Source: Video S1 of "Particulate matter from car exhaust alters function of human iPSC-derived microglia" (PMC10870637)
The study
The authors differentiate human induced pluripotent stem cells from healthy donors into microglia-like cells (iMGLs), expose them in culture to particulate matter (PM) collected from the exhaust of engines running on EN590 diesel or compressed natural gas, and test survival, metabolism, phagocytosis, reactive oxygen species and cytokine secretion.

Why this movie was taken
It is part of the basic description of cells exposed to diesel PM; a companion movie shows vehicle-treated cells. iMGLs were given 50 µg/ml EN590-PM. Single panel, greyscale, transmitted light (phase contrast in the paper's matching still images), no fluorescent marker; probably taken on the Incucyte system, though this is not stated for the movie. The paper says the EN590 sample contains large visible agglomerates as well as many single particles; nothing is labelled in the frames. Donor line not stated. One frame every 30 min for 5.5 h after treatment; printed clock 0d 0h 0m to 0d 5h 30m. Scale bar 200 µm; field 0.88 x 0.65 mm.

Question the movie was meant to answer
How, if at all, do the position, shape and movement of iMGLs change over the hours after EN590-PM is added?

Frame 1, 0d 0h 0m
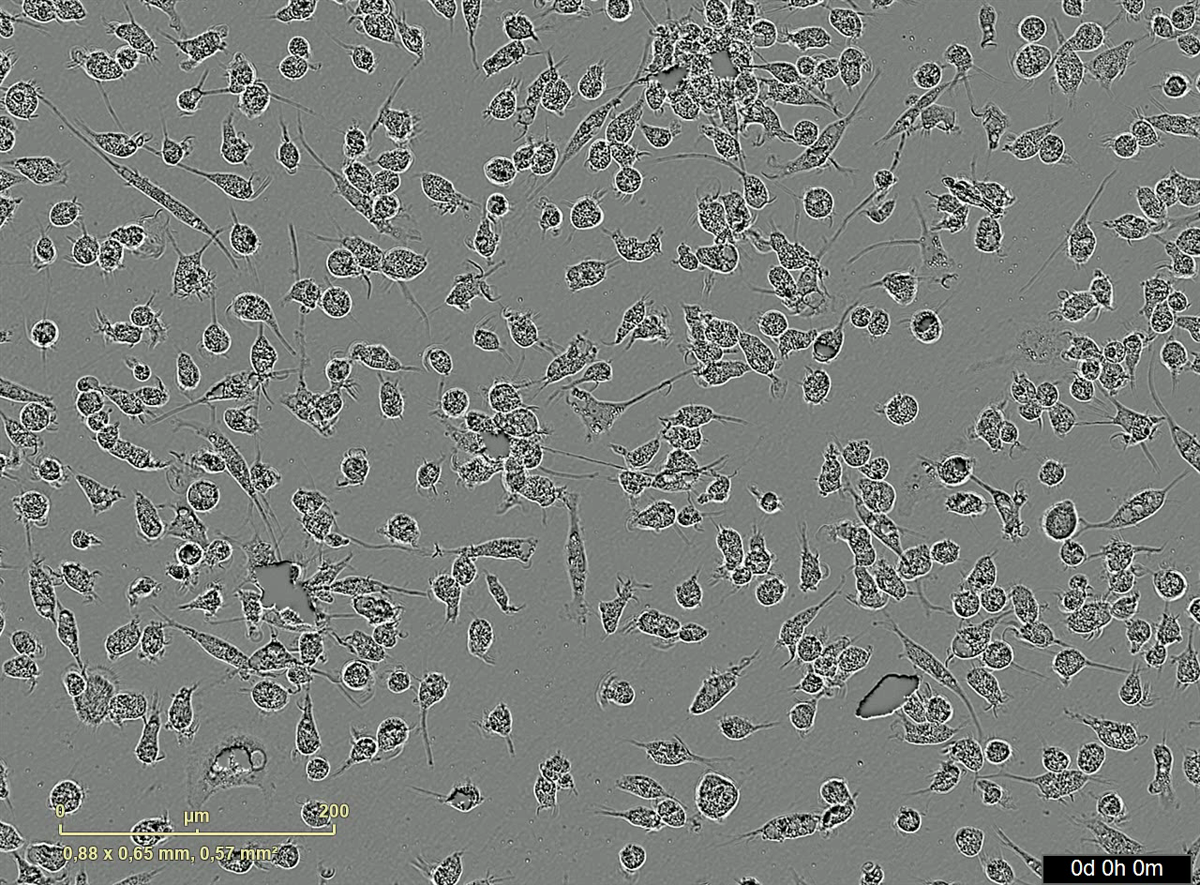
The culture is a sparse layer of human iPSC-derived microglia-like cells, stand-ins for the brain's resident phagocytes. Such cells normally survey their surroundings by extending and retracting actin-based processes, crawl toward targets using receptor and chemical cues, and engulf what they touch. Here they have just received diesel exhaust particles, including agglomerates too large for one cell to swallow, so the movie tests whether the cells relocate, change shape or move differently once this material lies among them.

At clock zero the population is mixed. Many cells are compact and round, many bear short spiky protrusions, and others are bipolar with thin processes tens of micrometres long or more, consistent with attached cells that explore their substrate. One very broad, flat cell contains a large vacuole-like compartment. Granules fill most cell bodies and cannot be identified as PM, but three compact cells, two right of centre and one near the bottom, already hold or clasp a featureless angular body, probably a small PM fragment.

Several larger featureless, sharp-edged patches are probably EN590 agglomerates, their flat interiors perhaps due to image filtering. Cells already crowd around those at the upper middle, centre and lower left, while a smooth-edged one at the lower right has few neighbours. The crowding may reflect early recruitment before imaging began, or agglomerates settling onto existing clusters; one frame cannot distinguish these or show movement.

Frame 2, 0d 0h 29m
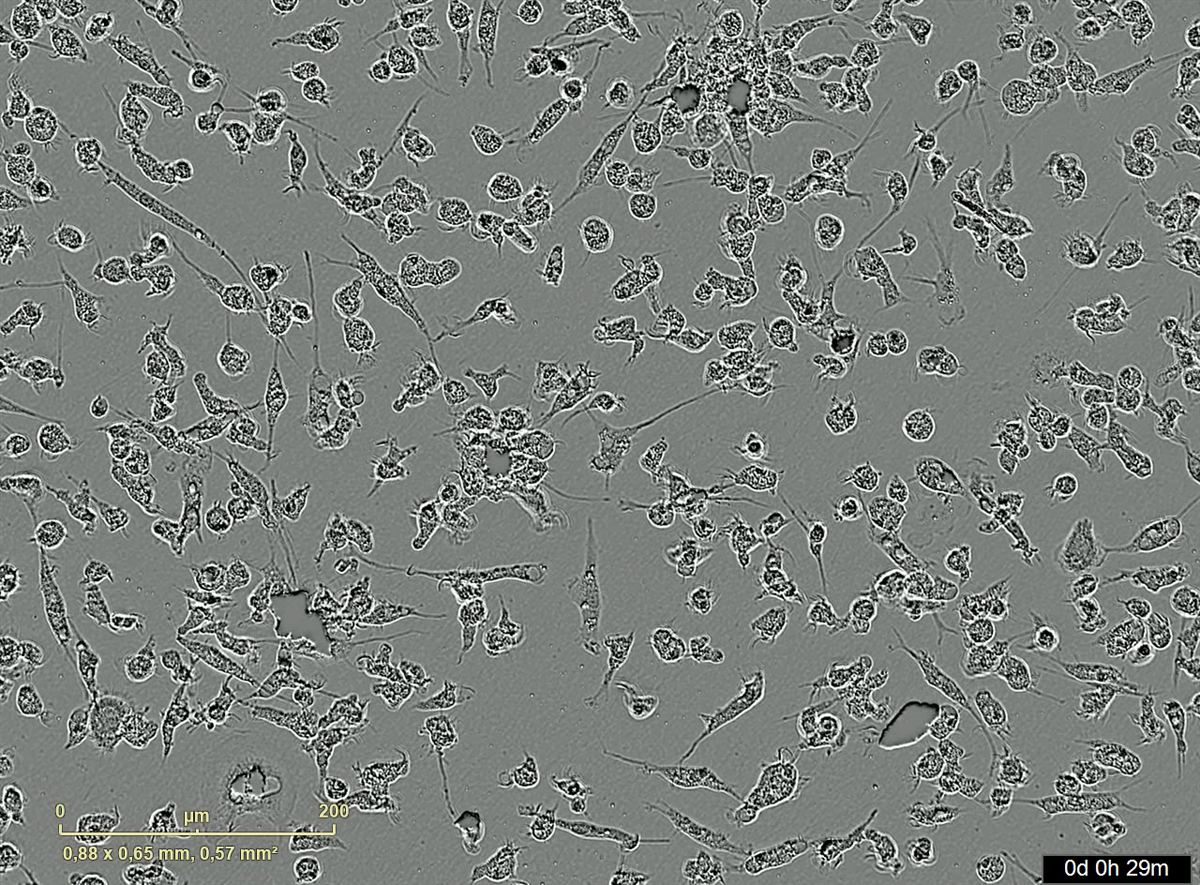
The smaller microglia-like cells are actively crawling and reshaping, while the long bipolar cells stay anchored. After discounting a shift of the whole field, several elongated cells and the broad vacuolated cell keep nearly the same places. Many short cells between them have rearranged, and fewer are smooth and round. More are now irregular, tapered or joined in small clumps, which probably reflects actin-driven protrusion and turnover of adhesions. In the companion vehicle movie most cells stay round and closer to their places over the same half hour, so a response to PM is likelier than recovery from dosing alone, although that field is denser.

Around the lower-left agglomerate, several cell bodies now crowd the right edge where mostly thin processes and a spindle cell lay before, suggesting local recruitment. The central agglomerate keeps a tight collar of cells and has itself shifted about 11 µm against the substrate, so its collar is probably already pushing or pulling it. The smooth one at lower right remains largely bare, so contact is uneven so far. With half an hour between frames, fast cells cannot be traced individually, and no engulfment is resolved.

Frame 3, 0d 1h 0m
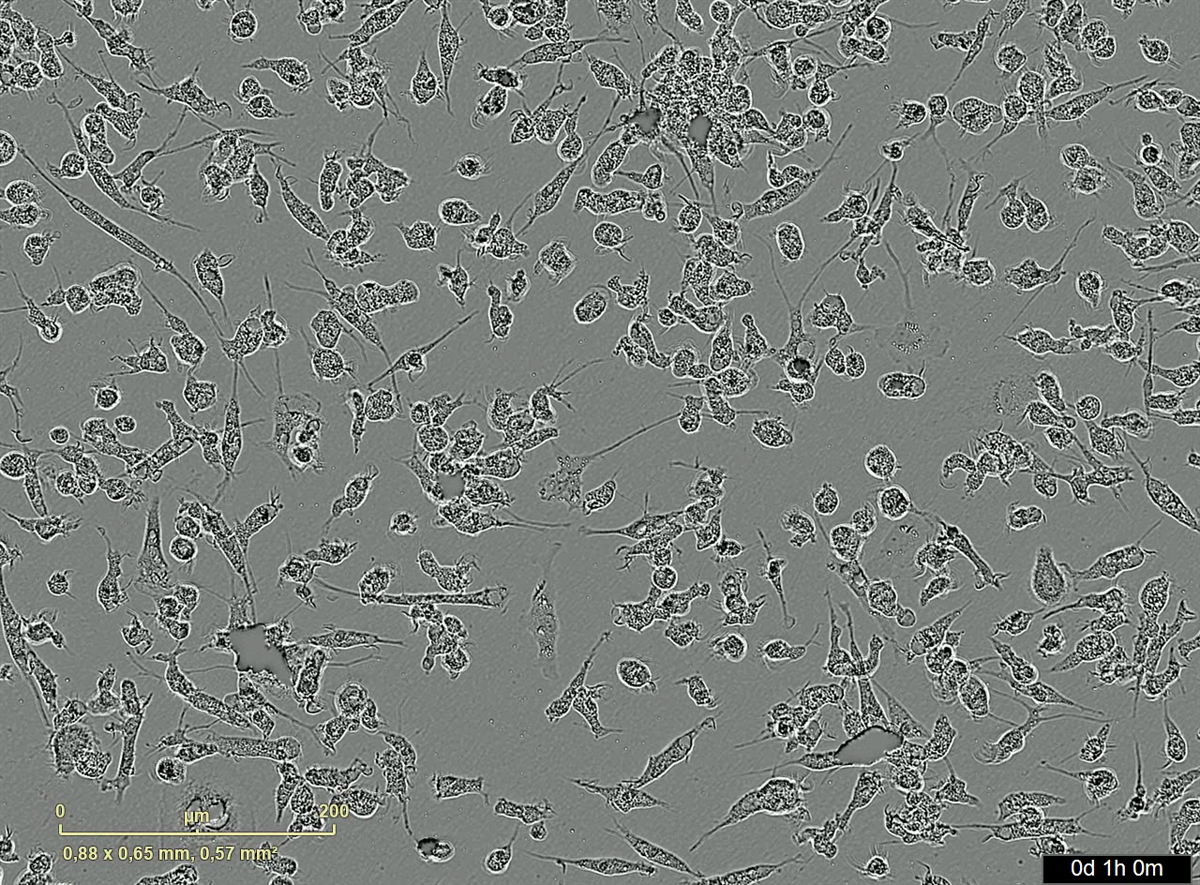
Microglia-like cells have now converged on the lower-right agglomerate, which had been almost bare, and have started to turn it. Once the whole-field shift is discounted, the agglomerate is within a few micrometres of where it was but has pivoted by about 15°. Tapered cells now abut its upper side, several with tails trailing away from it, while others touch its left tip and lower edge and partly cover its outline. A pivot just as cells attach fits traction on loose material. Covering tens of micrometres in half an hour needs only about 1 µm/min, an ordinary crawling speed. The cells may be following signals from the particle or its first contacts, or wandering in and adhering on touch; the frames cannot separate these.

At the lower-left agglomerate, contact persists but neighbours change: the right-hand crowd has loosened, while a cell at the top edge appears flatter. The exposed material is not clearly smaller, so cells are gripping or probing it, with no resolved uptake. Elsewhere, many cells remain extended and mobile, with no obvious widespread death.

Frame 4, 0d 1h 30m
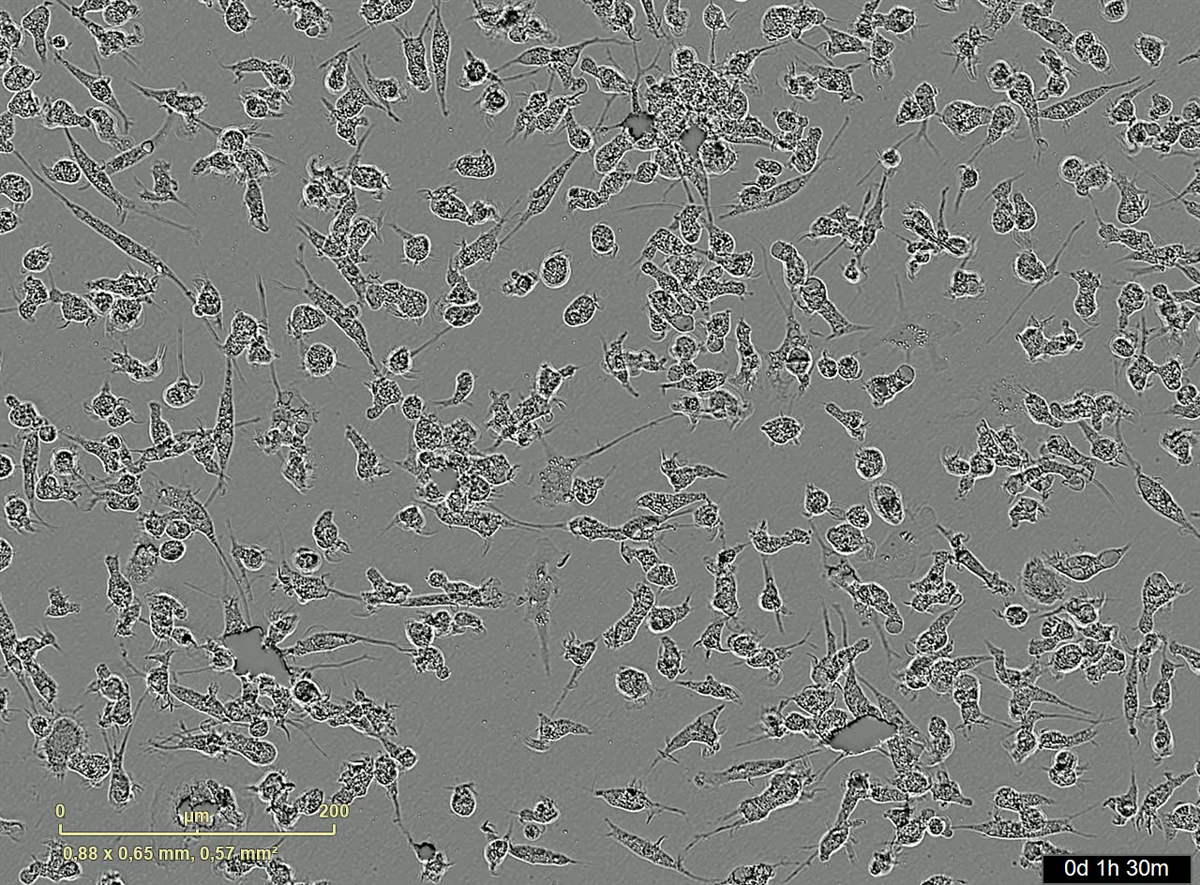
The microglia-like cells that reached the lower-right agglomerate are holding on and displacing it. Two tapered cells still press against its upper edge with their tails trailing away, and the whole agglomerate has moved about 10 µm toward that side relative to the substrate, so these contacts probably bear tension. Another rounded cell body now abuts its upper left side, while the cell at its left tip has left and the lower left edge is bare again. The right-hand upper-middle particle has also moved, by about 7 µm. Different directions of travel at different agglomerates argue against medium flow. The exposed part of the central agglomerate, like the lower-left and lower-right patches, has not clearly shrunk.

Away from these patches, a pear-shaped cell has flattened into a low disc with a fringed margin, as in substrate spreading. Just below it, scattered cells have gathered with no agglomerate visible among them, so PM contact cannot account for all the clumping. A neighbouring spindle cell shows a clear vacuole-like compartment at one end, as it did before in less prominent form; it may be swallowed fluid, though its contents are unknown.

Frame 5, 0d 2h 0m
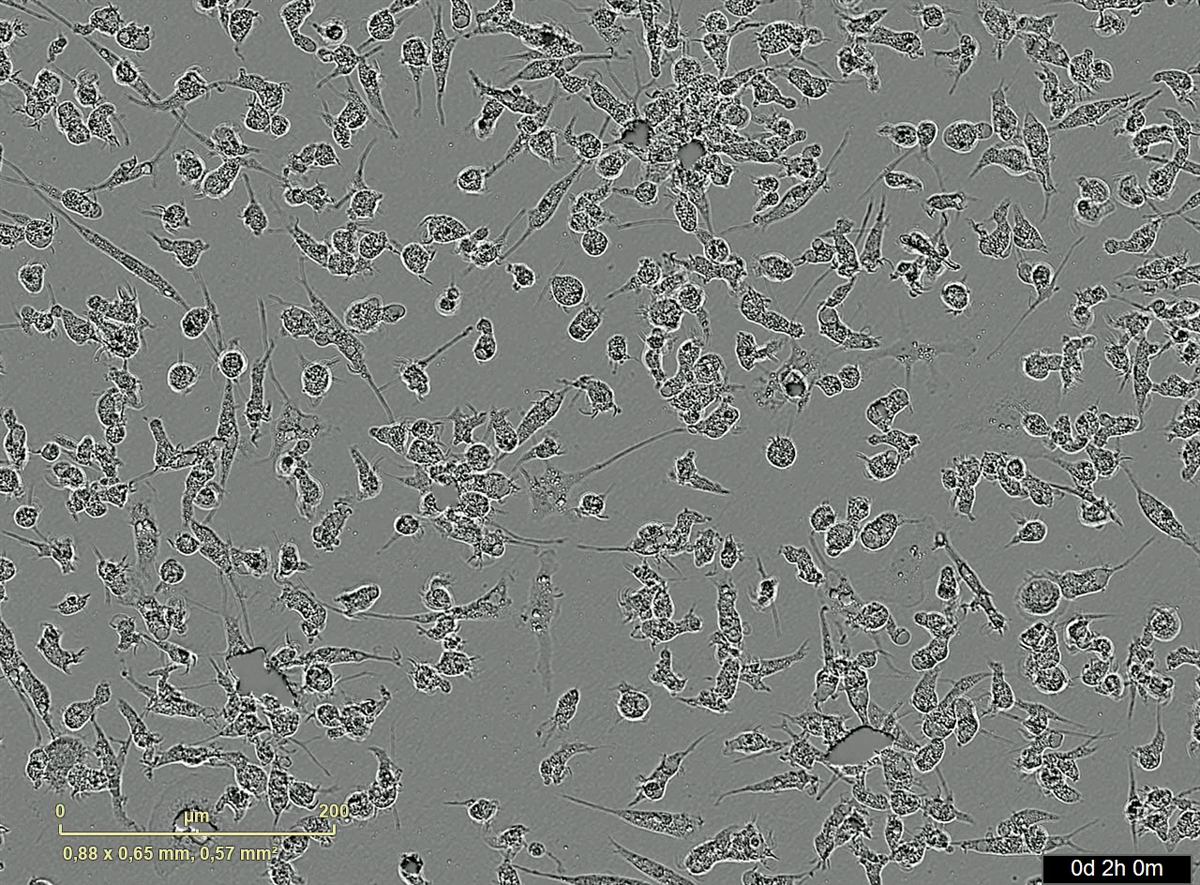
The microglia-like cells are keeping their hold on the agglomerates while individual members change place, so the clusters look like dynamic contacts rather than fixed aggregates. At the upper-middle cluster, a large rounded cell beside the right-hand particle has been replaced by smaller, irregular ones, yet both particles remain exposed. Tapered cells still pull against or grip the lower-right agglomerate. The lower-left patch has crept about 4 µm farther toward the cells beneath it. Neither patch has clearly shrunk, so clearance remains unproven.

Cells below the upper cluster have regrouped into a tighter clump, where a flat cell's long process still ends. That suggests cell–cell adhesion alongside attraction to particles, as no large agglomerate is visible there.

The recently flattened cell remains a fringed disc. A different, very thin cell to the right of the clump has drawn out into opposed extensions, so its spreading is becoming directional, probably through actin-driven protrusion. A nearby flat cell still has a rounded body with a dark interior on it, as in the previous three frames. This is probably the compact cell that carried an angular inclusion at the start, now lying on the flat cell, rather than material the flat cell has just swallowed.

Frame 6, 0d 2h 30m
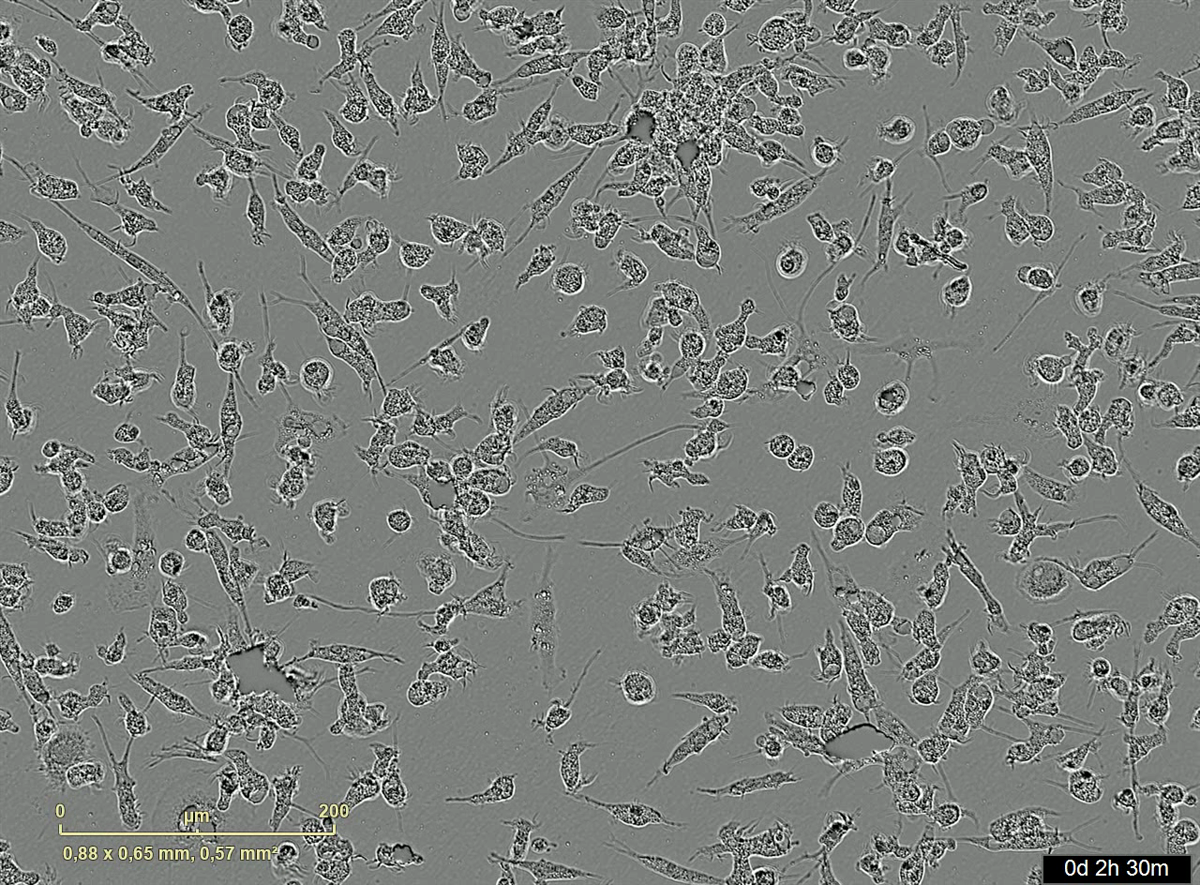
The microglia-like cells are pulling in around the upper-middle particles and turning them. Below the particles, several cells are now drawn into tapered shapes, bodies near the material and thin tails pointing away, as cells gripping a target would be. The two particles have stayed about 38 µm apart since the start, but the right-hand one has been displaced by nearly 20 µm and the line joining them has swung by roughly 40°. Such slow, sustained motion inside a crowd of attached cells is probably traction by the cells. The lower-left agglomerate is still well exposed and the lower-right one is still partly bare, so there is no sign of clearance.

The clump beneath the upper cluster has loosened into a chain of separate cells, so its cell–cell adhesion was transient.

In the flat cell nearby, the round outline enclosing the dark body is gone; a featureless, angular body now lies at its margin beside a granular cell. That favours a small PM fragment being held or passed along over a fluid vacuole, without proving ingestion. To its right, a cell has rounded up around what appears to be the same inclusion it has held since the first frame, so any uptake there preceded imaging.

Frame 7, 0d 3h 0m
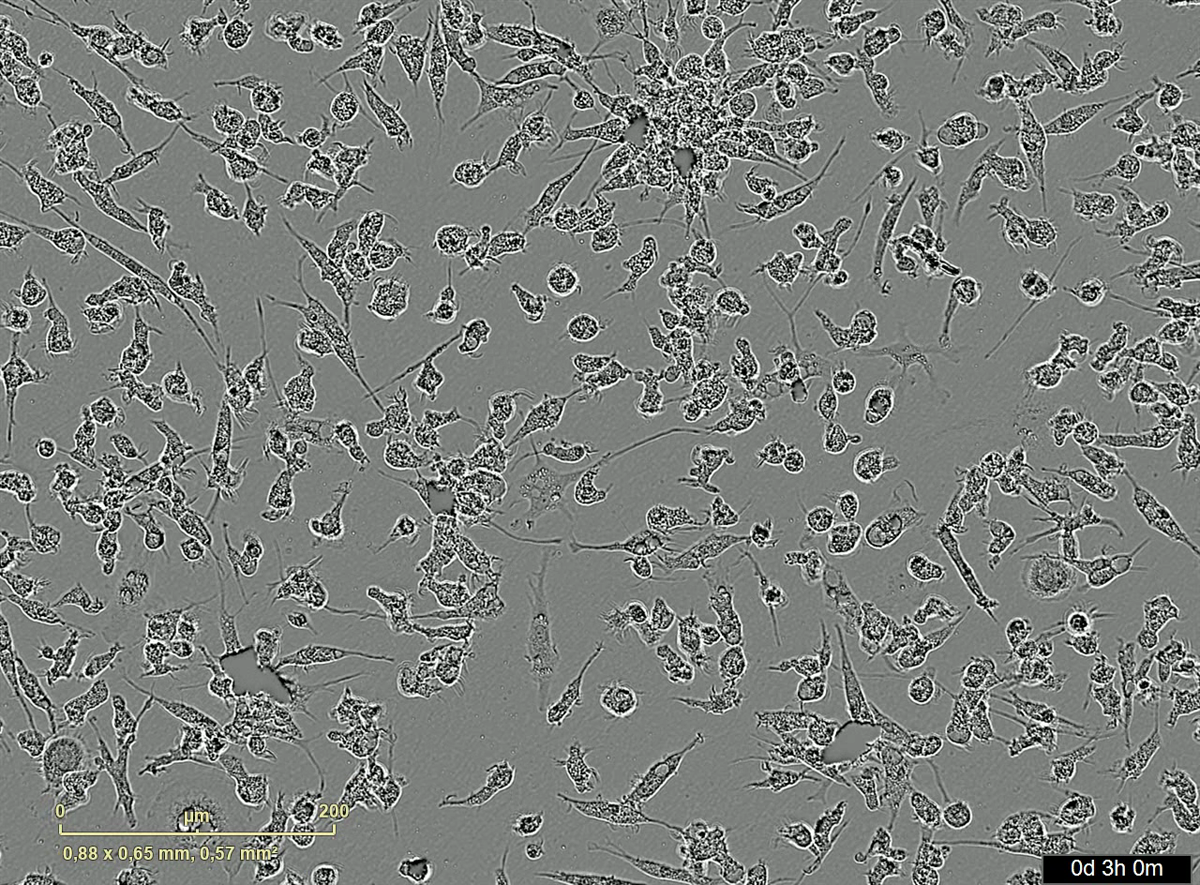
The microglia-like cells keep their grip on the agglomerates and keep moving them without clearing them. At the upper-middle cluster, cells have packed more densely around both particles, and their bodies now point inward more than in other parts of the field. The particles have come no closer together, but the right-hand one has slipped another few micrometres, so tension acts on them without uniting them; neither exposed face has become clearly smaller. The lower-right agglomerate has swung back by about 15° as the cells around it rearranged. At the lower-left agglomerate, the spindle cell that reached its top edge has left. The flat cell beneath still holds on, with a thin process trailing away, while a plump neighbour crowds the right shoulder and the outline is hardly altered.

Above that agglomerate, a very flat, faint cell has disappeared as a broad sheet, leaving a small pale body in the same area. It probably retracted through actomyosin contraction and lost adhesion; migration or injury remain possible.

To the left, scattered cells have joined into a branching clump without a visible agglomerate, while the chain beneath the upper cluster has thickened again. Cell–cell contacts therefore keep forming and breaking alongside particle contact.

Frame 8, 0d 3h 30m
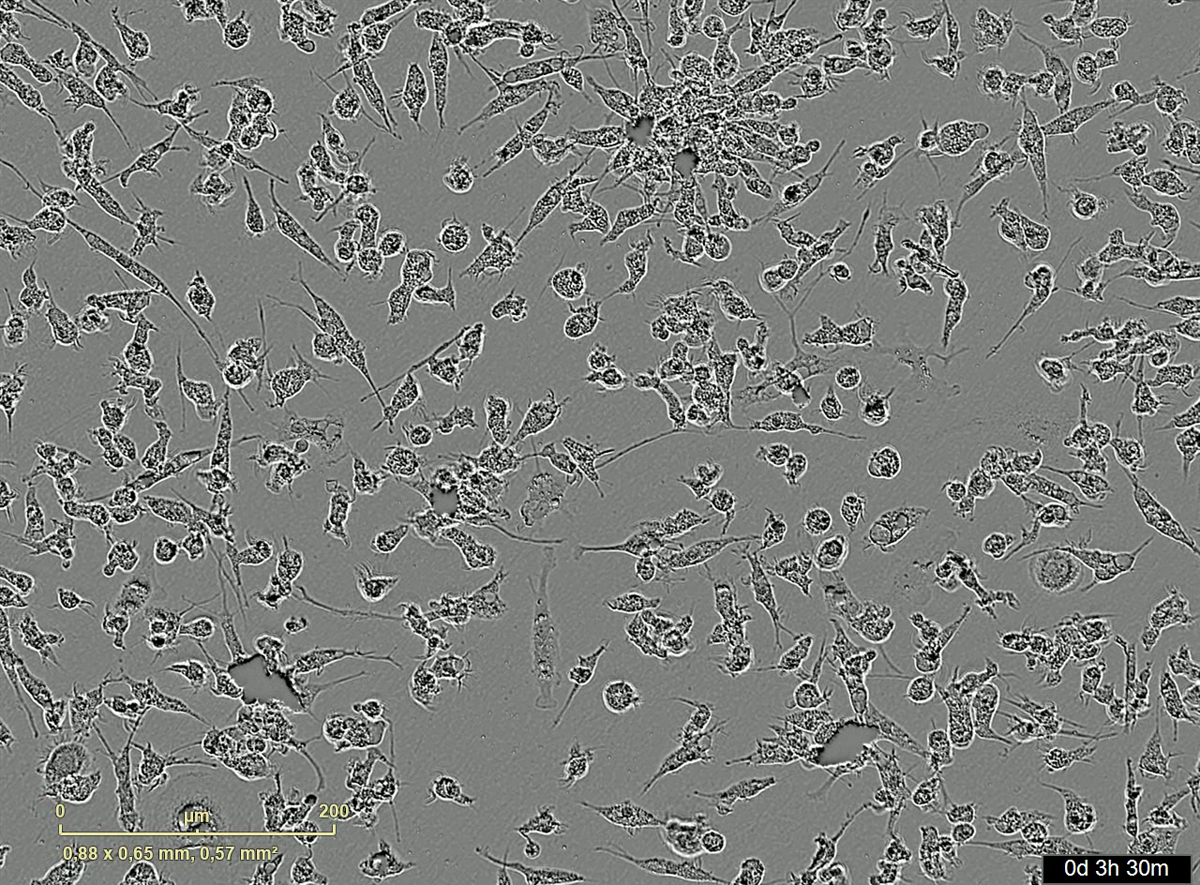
The microglia-like cells are organising around the agglomerates and shifting them rather than consuming them. Above and to the right of the upper-middle particles, clumped cells have drawn out into spindles pointing toward the centre, making the cluster more like a starburst. That fits polarised crawling inward or adhesion under tension, but one interval cannot separate them. The spacing between the particles is essentially unchanged.

At the lower-right agglomerate, more material is bare although tapered cells still hold its upper edge, so earlier narrowing was largely reversible cover. The lower-left agglomerate is also fully visible; the spread cell and neighbours beneath it have bunched into a tighter clump, probably by contraction and mutual adhesion, and the agglomerate has moved about 8 µm down and to the right, partly toward them. At the central particle, a rounded cell now overlies part of the exposed face.

The left-hand branching clump has partly come apart, again showing short-lived cell contacts. The flat cell below the upper cluster still has the angular dark body at its margin, beside the granular cell, supporting retention but not proving internalisation.

